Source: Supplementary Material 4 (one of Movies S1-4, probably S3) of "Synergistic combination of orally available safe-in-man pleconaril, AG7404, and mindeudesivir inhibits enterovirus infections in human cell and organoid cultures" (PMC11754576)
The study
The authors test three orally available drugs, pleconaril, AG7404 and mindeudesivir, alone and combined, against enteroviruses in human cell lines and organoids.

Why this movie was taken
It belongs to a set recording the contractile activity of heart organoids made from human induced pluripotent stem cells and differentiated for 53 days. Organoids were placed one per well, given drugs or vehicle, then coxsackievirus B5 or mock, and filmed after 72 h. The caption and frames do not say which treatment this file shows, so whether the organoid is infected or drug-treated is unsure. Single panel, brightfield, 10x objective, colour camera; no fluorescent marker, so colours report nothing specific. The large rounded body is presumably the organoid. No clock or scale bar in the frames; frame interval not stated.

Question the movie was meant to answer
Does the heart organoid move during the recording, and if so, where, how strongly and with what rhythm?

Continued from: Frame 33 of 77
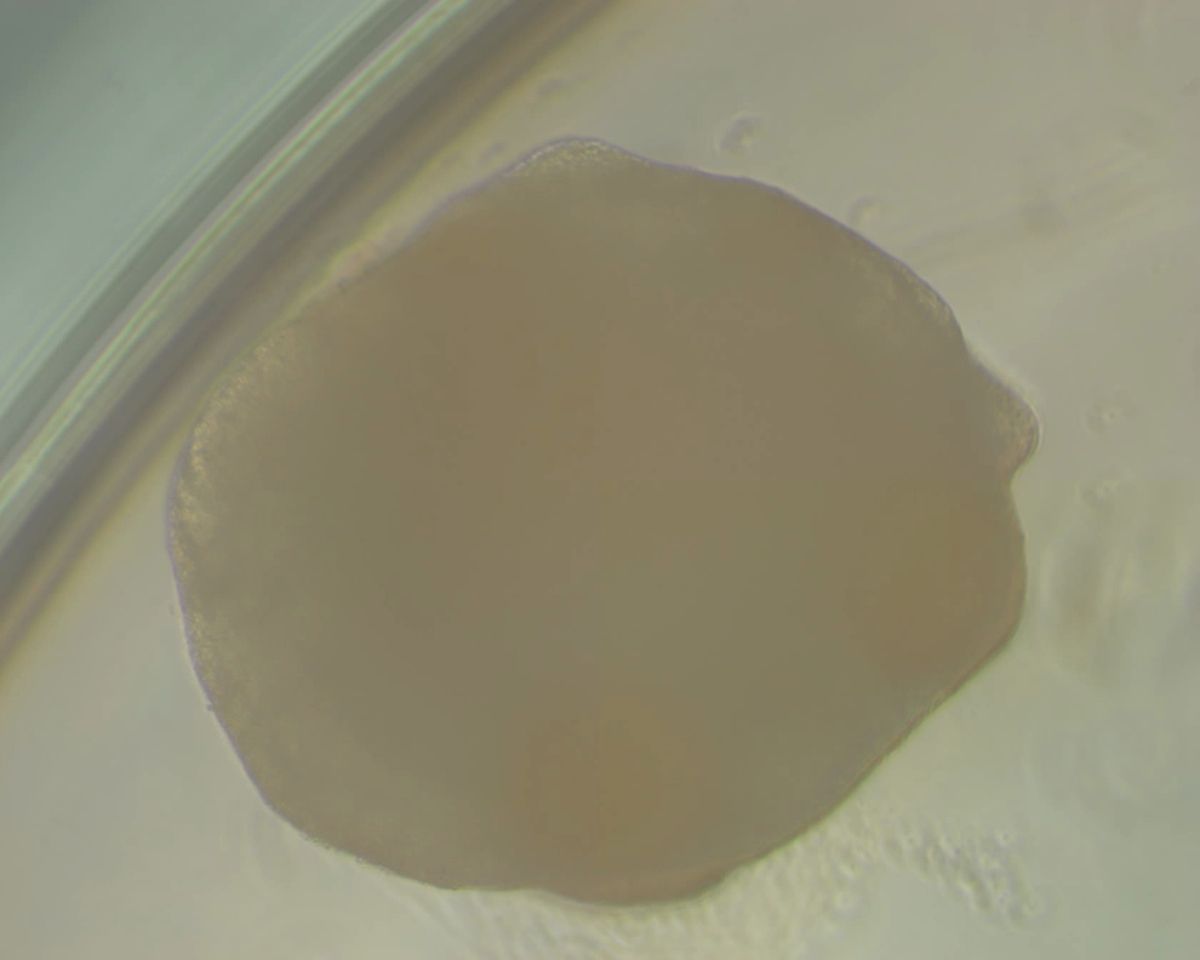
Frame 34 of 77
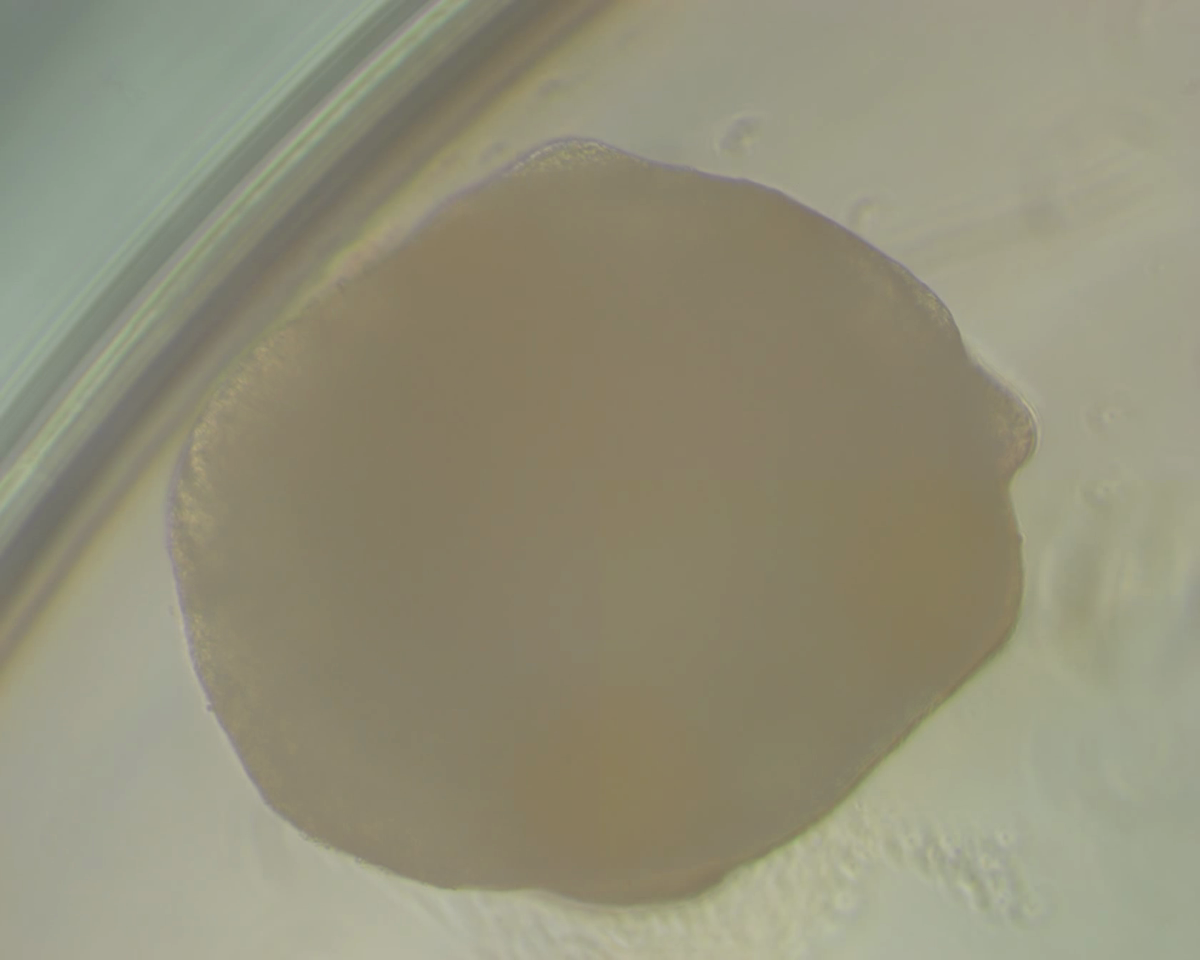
The organoid continues the withdrawal of its fifth beat and is nearly back to its drawn-in state. The wall below the bud and the bud itself retreat by a further 0.3 percent of the organoid's width in this one frame, so about four fifths of the outward excursion has been undone since the peak, and the small step in the wall reappears. The shoulder above the bud and the granular cap follow by about 0.2 percent, while the opposite flank, which had returned early, and the lower border hardly move. The outward position lasted only about two frames, fitting the 7.3 frame spacing.

If outward is the active phase, this is relaxation: cardiomyocytes pump calcium back, cross-bridges detach and the displaced tissue recoils elastically. The returning step would then be slack coming back to the surface. The surface puckering as cardiomyocytes beneath it shorten could look similar, but would make inward the active phase, which fits the timing of earlier beats less well. The motion remains small, with treatment unknown.

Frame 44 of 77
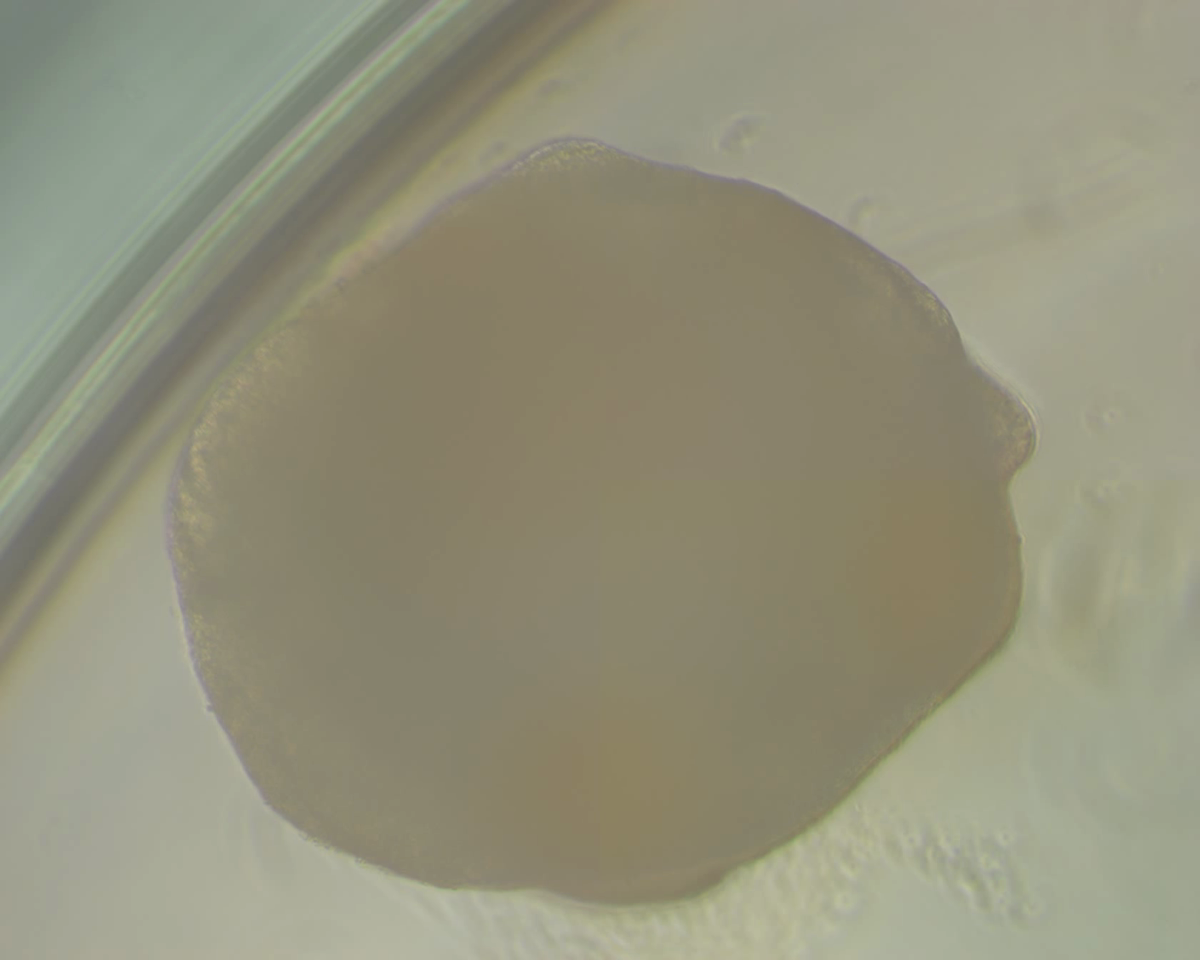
The organoid completed a sixth beat. The wall below the bud finishes drawing in by frames 36 to 37, starts out at frame 38, is fully outward at frames 39 to 40 with the bud, shoulder and cap following the same course, is mostly back by frame 41 and rests drawn in through frame 44. The peak again comes about 7.3 frames after the last, with no skipped or extra stroke, consistent with a single dominant pacemaker region.

The wall spends about half of the cycle at or near the drawn-in position and only two to three frames clearly outward, and it approaches the drawn-in position through a slow tail. At slow or moderate rates, cardiomyocytes usually spend longer relaxed than shortened, so the drawn-in state is more likely rest and the outward excursion the contraction, probably muscle elsewhere pushing this side out. A prolonged contraction from slow calcium removal could give similar dwell times, but would not readily explain the steep outward and tailing inward movements.

The excursion stays near 0.7 percent of the organoid's width, with no sign of recruitment of more muscle, and treatment cannot be inferred.

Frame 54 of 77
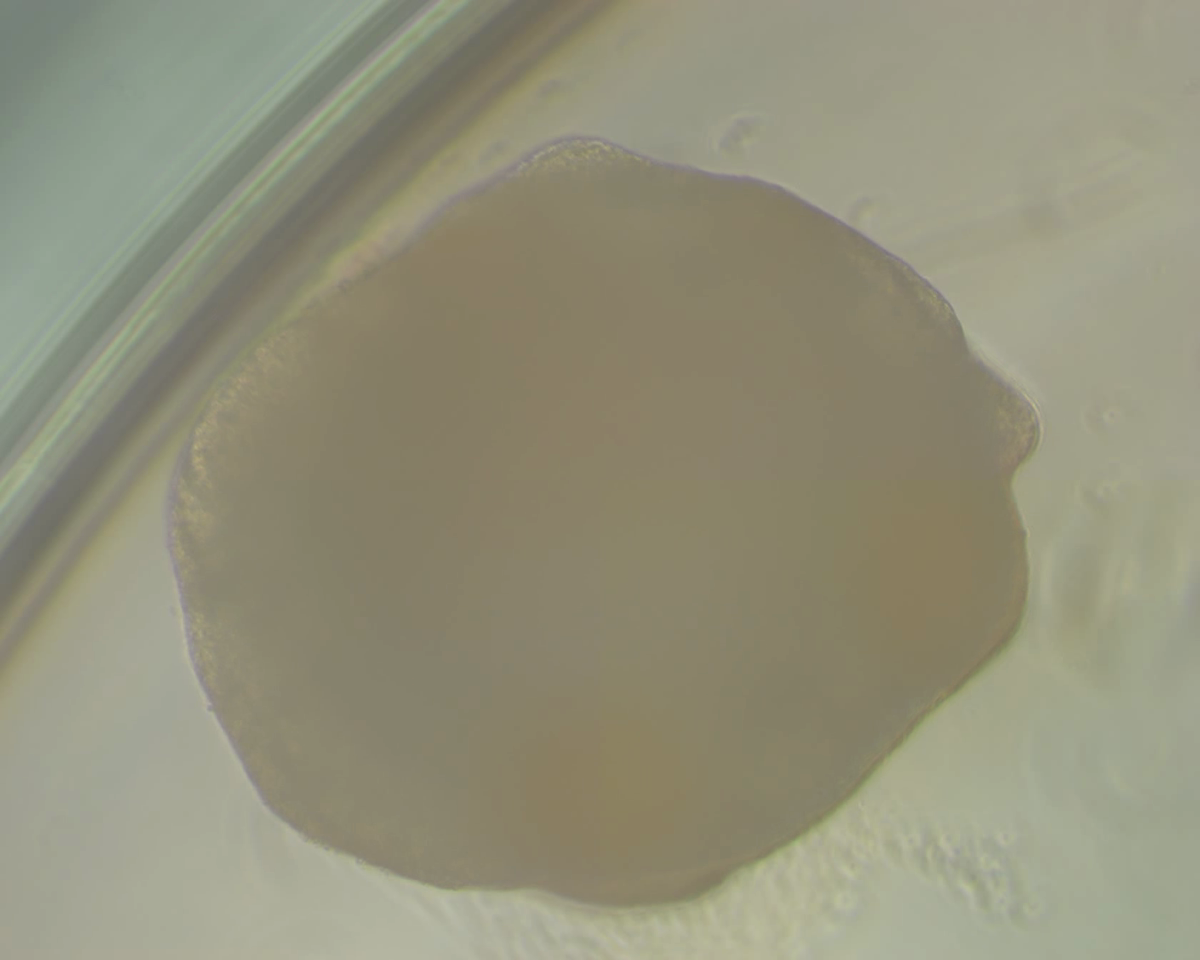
The organoid completed a seventh beat and is now at the peak of its eighth outward stroke. The wall below the bud starts out at frames 45 to 46, peaks at frame 47, is largely in by frame 49 and rests until frame 52, then moves out from frame 53 to its peak at frame 54, where its small step is smoothed away. Eight peaks give a mean spacing of 7.3 frames, varying by less than a tenth of a frame from beat to beat. With no pause or extra stroke, this is consistent with one stable pacemaker region.

The bud, the shoulder above it and the granular cap shift the same way. The opposite flank moves inward by about 0.2 percent of the organoid's width, peaking a frame earlier, and the lower border moves least. The bud side thus bulges by about 0.7 percent over a steadier base while the upper tissue is sheared toward it. The drawn-in state again lasts longer, favouring it as rest, with the bulge probably tissue displaced by muscle shortening elsewhere. Stroke size shows no trend, and treatment cannot be inferred.

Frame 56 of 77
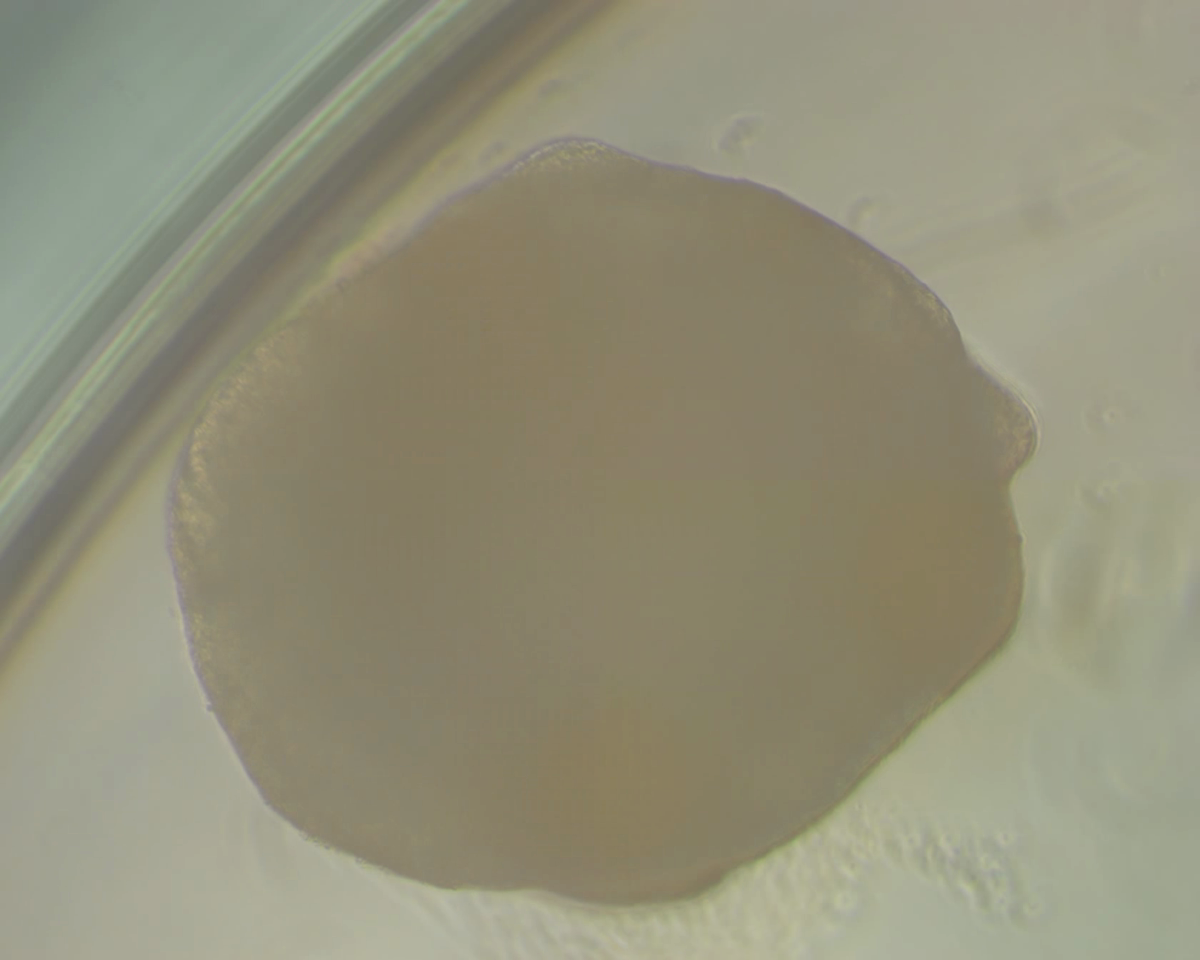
The organoid has ended its eighth outward stroke and returned most of the way to its drawn-in state. The wall below the bud eases in by about a quarter of a percent of the organoid's width at frame 55 and reaches nearly 0.6 percent in all by frame 56, about four fifths of the stroke, and its small step sharpens again. The bud returns by at least as much, the shoulder above it and the granular cap by nearly half a percent, while the opposite flank and lower border move little. The outward phase thus ends within about two frames of its peak, as in earlier beats.

If drawn-in is rest, as its longer duration suggests, this is probably relaxation: cardiomyocytes clear calcium, cross-bridges detach and the displaced tissue recoils. The outward stroke was completed from rest in two frames, whereas this withdrawal is still unfinished after two, which also fits outward as the active phase. Pacing appears unchanged, and treatment cannot be inferred.

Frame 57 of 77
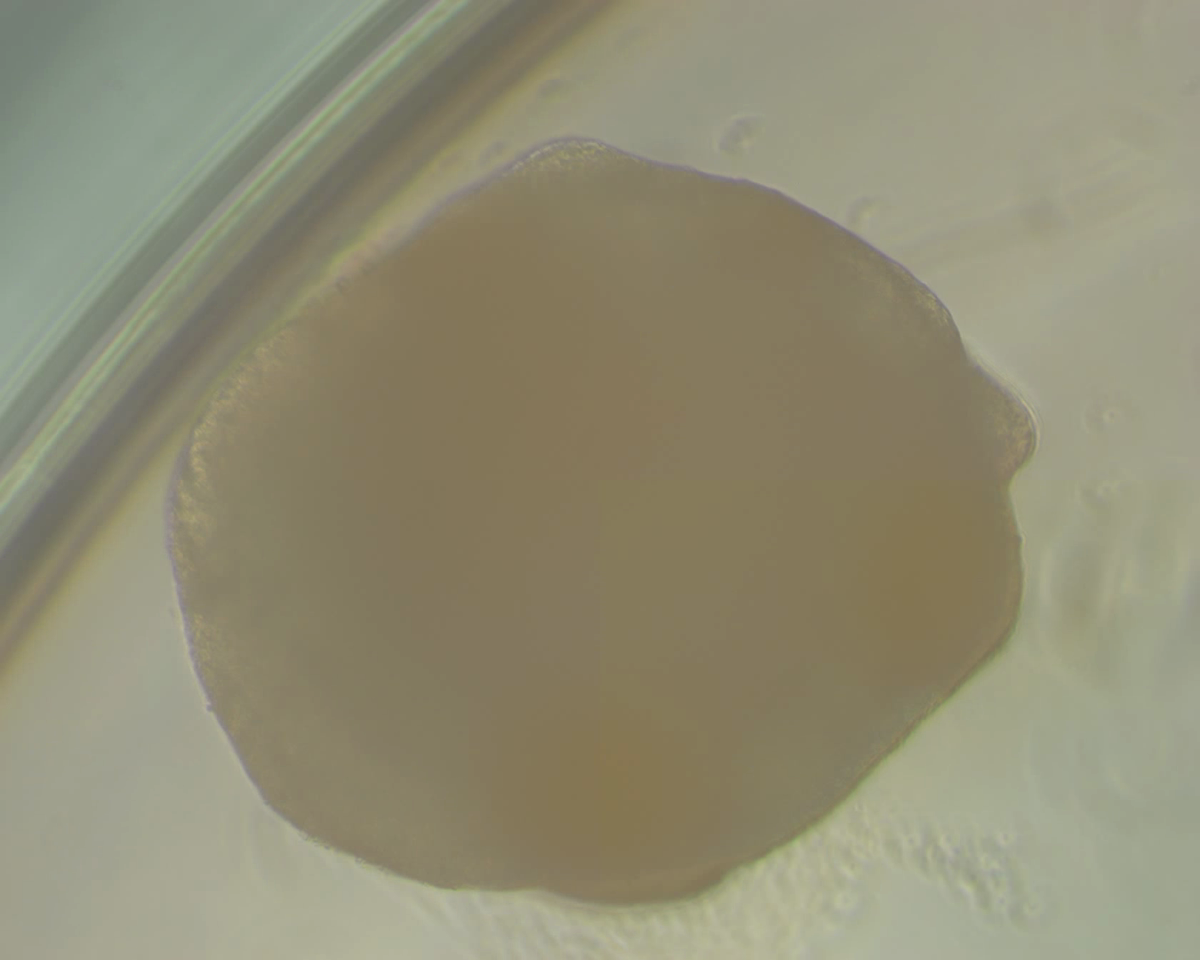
The organoid is finishing the withdrawal of its eighth beat and settling into its drawn-in state. The bud and the wall below it move in by a further 0.1 percent of the organoid's width or slightly less, and the shoulder and granular cap by about half that; the small step in the wall persists and the opposite flank and lower border are practically still. Most of the inward movement had therefore happened by frame 56, leaving a slow tail here, as in earlier beats. Such a tail fits viscoelastic recoil as the last cross-bridges detach, if drawn-in is rest, though nothing in the frame reports cross-bridges or calcium.

The marked darkening inside the organoid is not calcium, pigment or tissue movement. It did not accompany earlier beats and the medium and well dim slightly too, so it is probably a camera tone adjustment. At the established spacing, the next outward peak would be expected around frames 61 to 62. Treatment cannot be inferred.

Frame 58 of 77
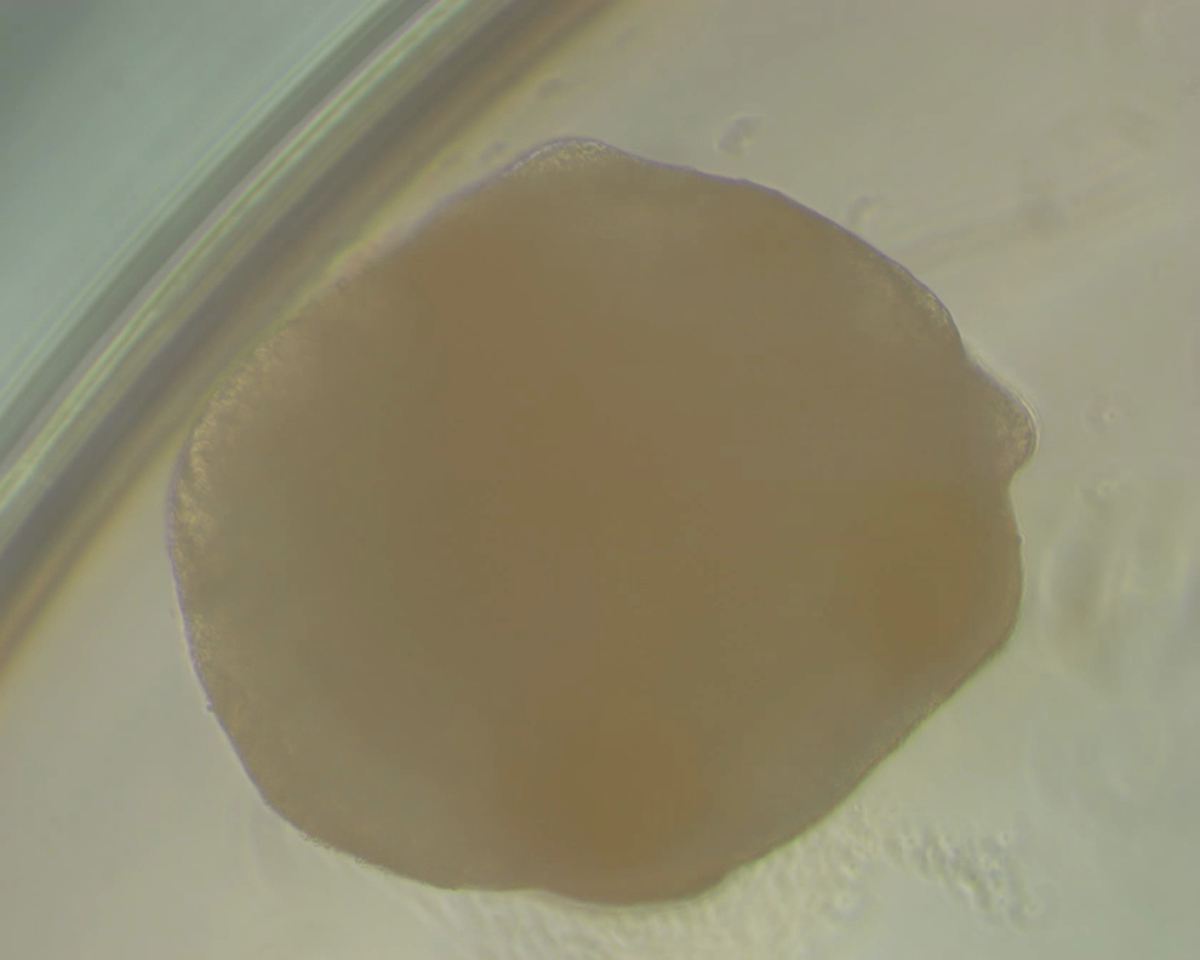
The organoid has come to rest between beats. The wall below the bud and the bud itself settle inward by a last trace, about 0.03 to 0.04 percent of the organoid's width, reaching the same drawn-in position as before earlier strokes; the shoulder, granular cap, opposite flank and lower border are practically still. The inward tail noted at frame 57 is thus real and is now ending.

This quiet pause, reached by a decaying approach, adds to the case that drawn-in is the relaxed state. In beating cardiomyocytes generally, calcium is low between beats while pacemaker-like cells drift back toward threshold, though nothing here reports voltage or calcium. A sustained weak contraction would look just as still. The interior's further darkening has no matching border movement and is probably the same camera adjustment, so it says nothing about contraction or infection.

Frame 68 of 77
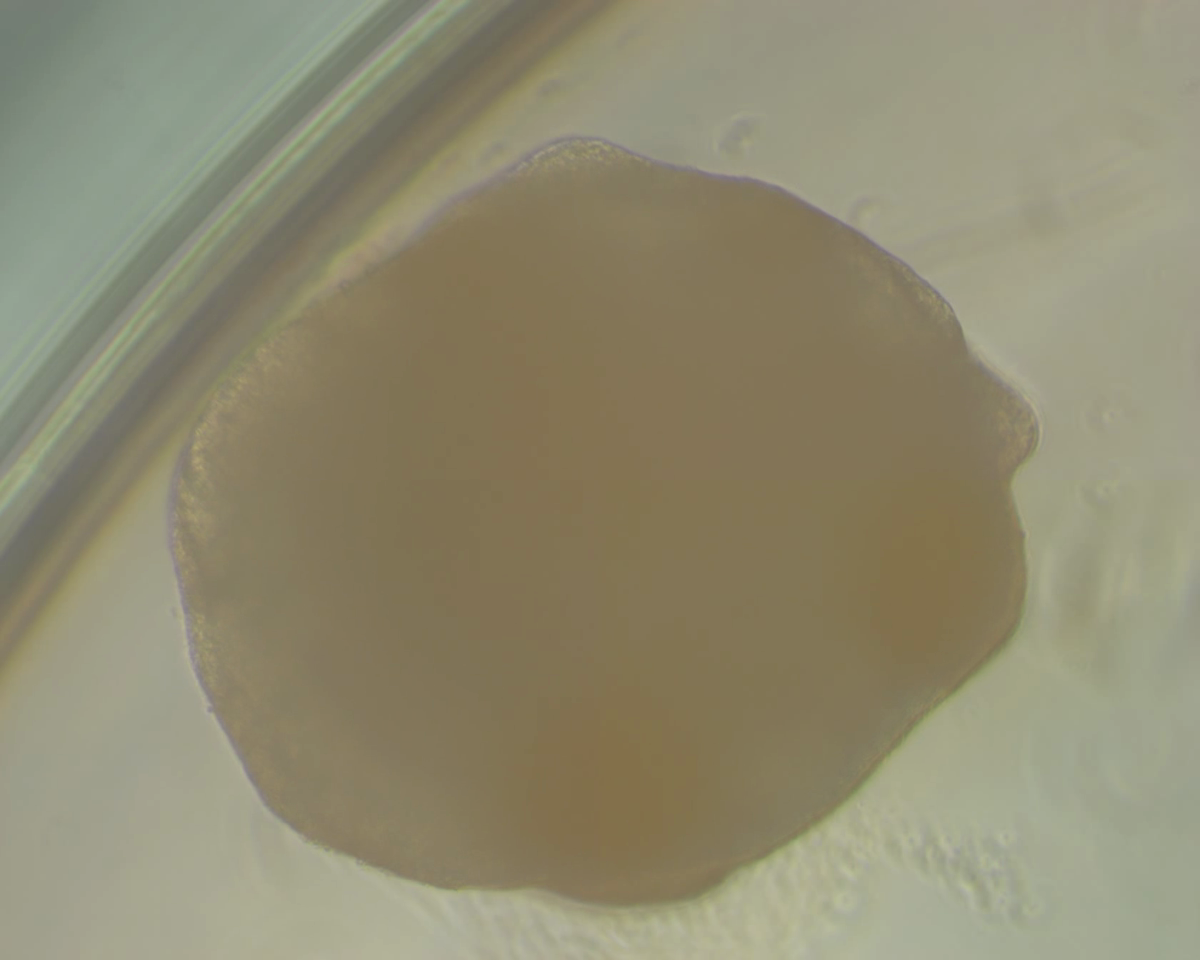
The organoid completed a ninth beat and is now in its tenth outward stroke. The wall below the bud starts out at frame 60, is fully out at frames 61 to 62, as the earlier spacing predicted, is mostly back by frame 63 and at rest by frames 65 to 66, then is well out again at frame 68. The ninth peak keeps the mean spacing at 7.3 frames and the tenth stroke begins on time, with no dropped or extra stroke. That steadiness favours one pacemaker region whose impulse reaches the working muscle each time, though the beat rate remains unknown. The longer drawn-in phase again favours that state as rest.

At frame 68 the granular cap has already slid fully toward the bud side, by over half a percent of the organoid's width, and the opposite flank has moved in by about 0.2 percent, its usual limit, while the lower border stays steadiest. As at frame 24, the upper and far-side tissue thus moves early in the stroke. Shortening muscle may be shearing passive tissue over a steadier base. The stroke shows no growth or fading, and treatment cannot be inferred.

